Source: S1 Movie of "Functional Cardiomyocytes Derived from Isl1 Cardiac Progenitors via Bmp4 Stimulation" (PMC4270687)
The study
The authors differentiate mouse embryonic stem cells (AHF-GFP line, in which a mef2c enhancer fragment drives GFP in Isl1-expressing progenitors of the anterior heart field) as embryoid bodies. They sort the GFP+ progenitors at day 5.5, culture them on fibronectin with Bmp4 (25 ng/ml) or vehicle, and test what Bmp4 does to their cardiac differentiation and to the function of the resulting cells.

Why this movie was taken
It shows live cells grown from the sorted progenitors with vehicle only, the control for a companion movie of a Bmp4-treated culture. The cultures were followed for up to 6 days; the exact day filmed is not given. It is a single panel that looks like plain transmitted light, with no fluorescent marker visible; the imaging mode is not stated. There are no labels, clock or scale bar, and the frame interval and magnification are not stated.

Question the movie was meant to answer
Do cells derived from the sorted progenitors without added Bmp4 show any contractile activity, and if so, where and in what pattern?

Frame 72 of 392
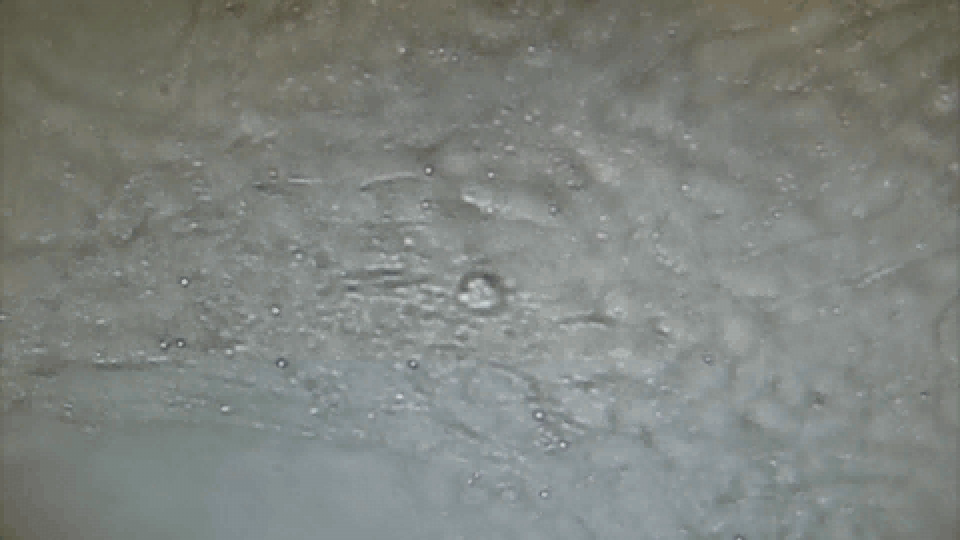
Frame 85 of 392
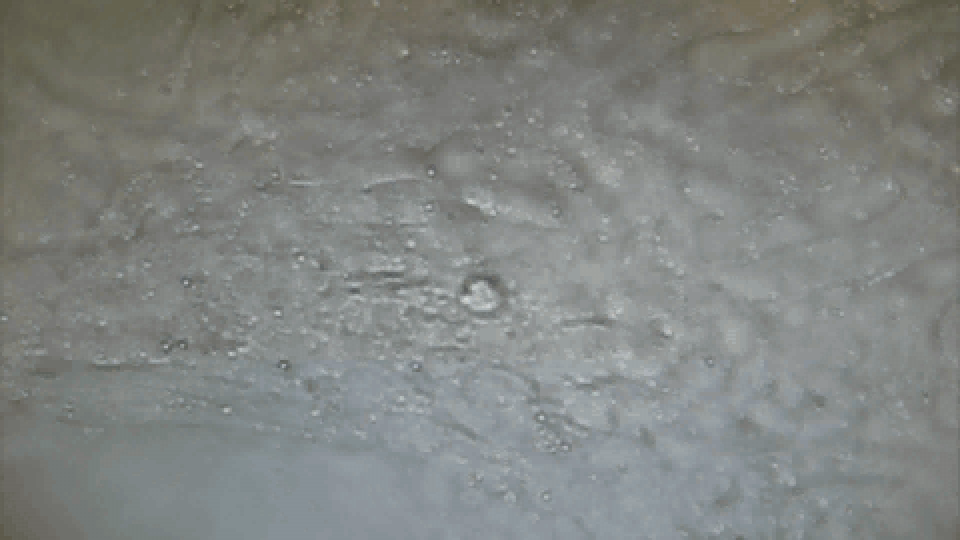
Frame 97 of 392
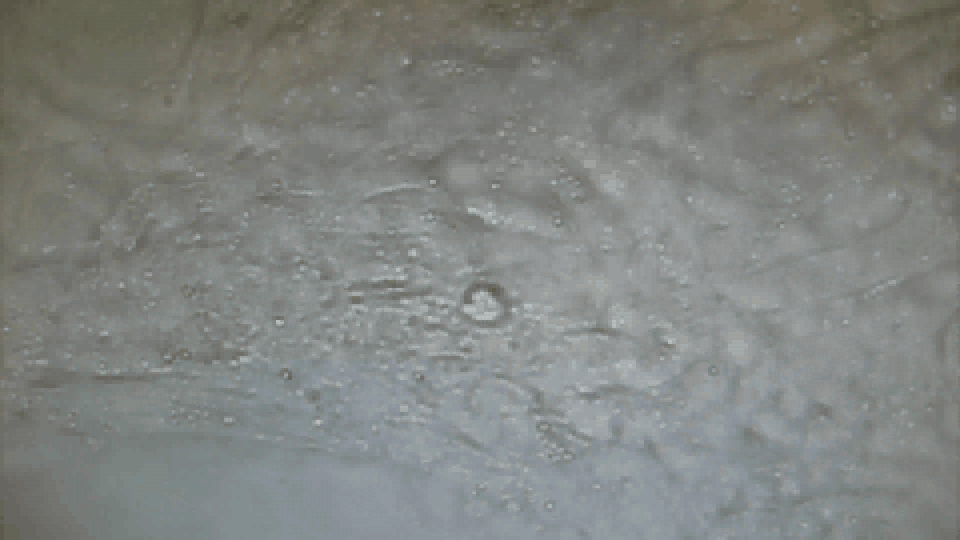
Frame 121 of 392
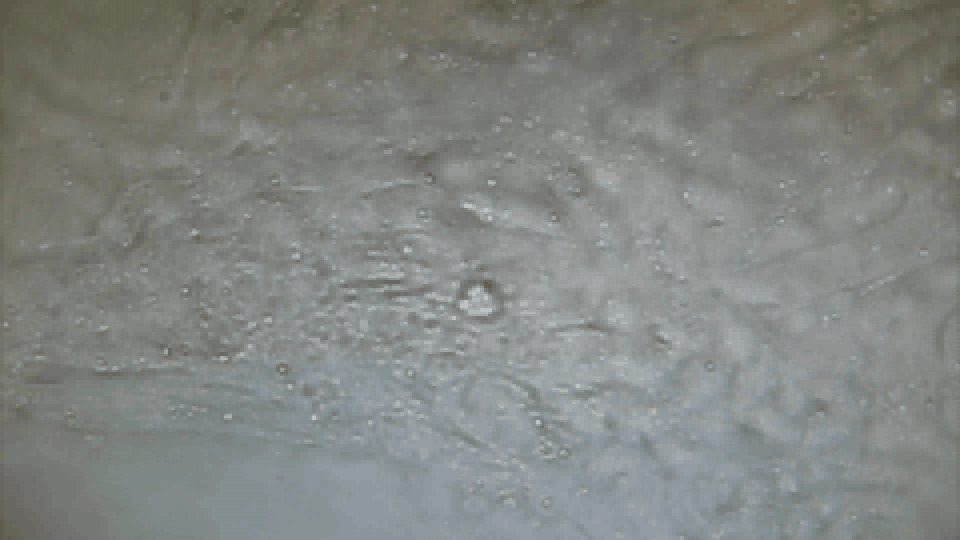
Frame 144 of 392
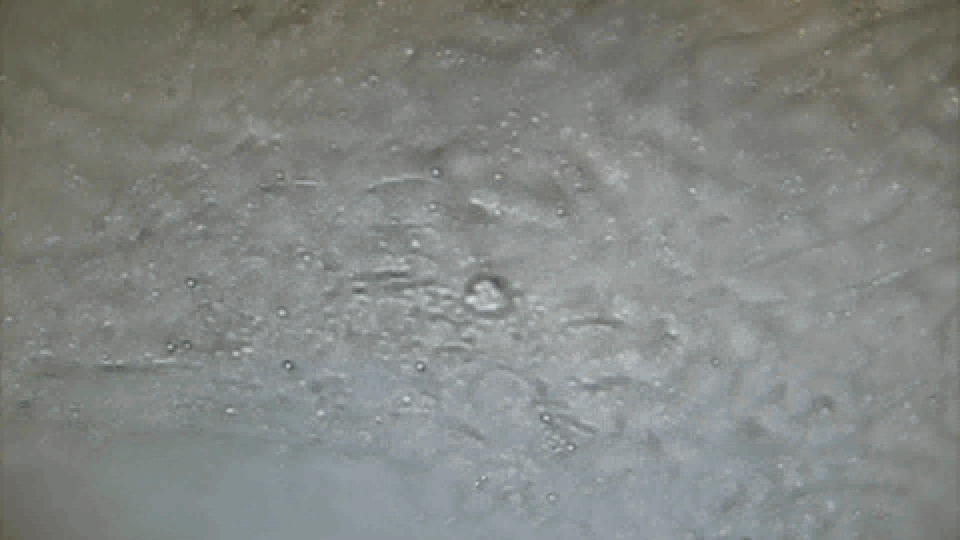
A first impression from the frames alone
Spontaneous rhythmic contraction of one fixed patch without added Bmp4. Neighbouring cell landmarks are drawn along the band toward the rounded body and recoil, while distant granules keep their spacing. The pull is visible as shortened spacing at frames 56, 324 and 392 compared with 45, 347 and 380. Tracking in the notes gives six onsets (about 50, 110, 180, 245, 317, 383), with the same site and direction each time. A local, reversible, repeated twitch is what a small group of spontaneously active cardiomyocytes would produce. So the vehicle condition is not a zero-contraction baseline, and Bmp4 may act on how much tissue is recruited or how strongly it pulls, not on whether beating occurs at all. Cardiomyocyte identity is inferred from movement only.

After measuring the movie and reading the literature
Untreated heart progenitor culture beats in one patch
In the one untreated control field filmed, a patch of cells pulls inward six times, about every 66 frames (the sixth pull is cut off by the end of the file), just as the source paper says when it titles this movie "Beating cardiomyocytes ... treated with vehicle control".

Two things limit this check. No calcium signal or sarcomere stain exists for the filmed field, and no movie shows a culture that should not beat. Within those limits, the control field beats, and the paper already says so.

The image wanders by tens of pixels and jumps at a compression keyframe every 24 frames, so I compared nearby structures. The rounded body moves left and up against the streaks on its left in 6 of 6 events, at frames 57, 116, 186, 251, 322 and about 388. The file ends before the sixth relaxes, so recoil is seen in 5. Pulses last 11-14 frames at half height, recur about every 66 frames (SD 5.5), and are not locked to keyframes. Half-rise frames match the reader's onsets. Tissue just below and right of the body moves up to 6.5 px left, in 5 of 5 complete events, against 2.6-3.0 px expected at off-beat times.

Two parts of the observation fail. Cells on the right do not reliably close on the body: that spacing shortens clearly in only 2 of 6 events, because the body is carried along. And distant landmarks are not all still: 14 of 50 far box pairs move at all six events, compared with 22 of 41 near ones, mostly where one end lies in the streak area or at the patch rim. The moving zone is wider than described, and I cannot separate contracting cells from passively pulled ones or exclude a second focus.

The Bmp4 movie beats six times, every 62 frames, 1 of 1 other movies.

The best explanation is a cluster of spontaneously active cardiomyocytes. In this field that is inferred; sister control cultures contain cTnT-positive cells, striated cTnT, cardiac action potentials and rhythmic calcium transients. Drift, codec artefact and smooth muscle fit poorly.

The caption calls the movie beating cardiomyocytes from vehicle-treated progenitors, and the text reports widespread beating foci. S4 Fig plots about 5 foci per control field and about 11 with Bmp4. So a non-zero control, and Bmp4 acting on the amount of beating tissue, are the paper's own results. Stronger pull with Bmp4 is untested, and calcium transients are smaller with Bmp4. Beating foci from spontaneously differentiating mouse ES cells are also known elsewhere. Only the motion tracking is new, for one field.

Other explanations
1) Hand-held camera drift or focus change (2%): real and large, and it contaminates single landmark spacings, but body-against-streaks pulses recur in 6 of 6 events in one direction with low off-beat noise. 2) Codec keyframe artefact (below 1%): every 24 frames, with beat phase varying. 3) Smooth muscle contraction (2%): SMA+ cells are about 77% of untreated cultures (S2 Fig), but a brief regular twitch fits cardiac cells better (established knowledge). 4) Tugging by a beating patch elsewhere (about 2% as the sole cause): the largest displacement lies inside the field, though the wider motion (14 of 50 far pairs) means a second focus, especially near the streaks, is not excluded.

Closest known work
Nearest: PMC4270687 (source, opened): same cells, same movie, same claim; only frame-by-frame motion tracking is left as new. PMC8078107 (opened at passages): mouse ES embryoid bodies form rhythmic beating foci by spontaneous differentiation, doubled in Dand5 mutants; differs in unsorted cells. PMC6169972 (opened at passages): spontaneous ES cardiac differentiation with beating foci counted, fewer after Ccbe1 knockdown; differs in unsorted cells. Qyang et al. 2007, Cell Stem Cell: not opened, cited in the source for the AHF-GFP line.

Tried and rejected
Template block matching gave no output, probably a time-out. Automatic PCA choice picked a drift mode and missed the beats. Right-patch-minus-body spacing, the reader's own measure, shows the shortening in only 2 of 6 events. Far-pair control did not come out clean: 14 of 50 positive. Conversion to beats per minute rejected (no frame rate). Comparison of pull strength between arms rejected (one field each, no scale).

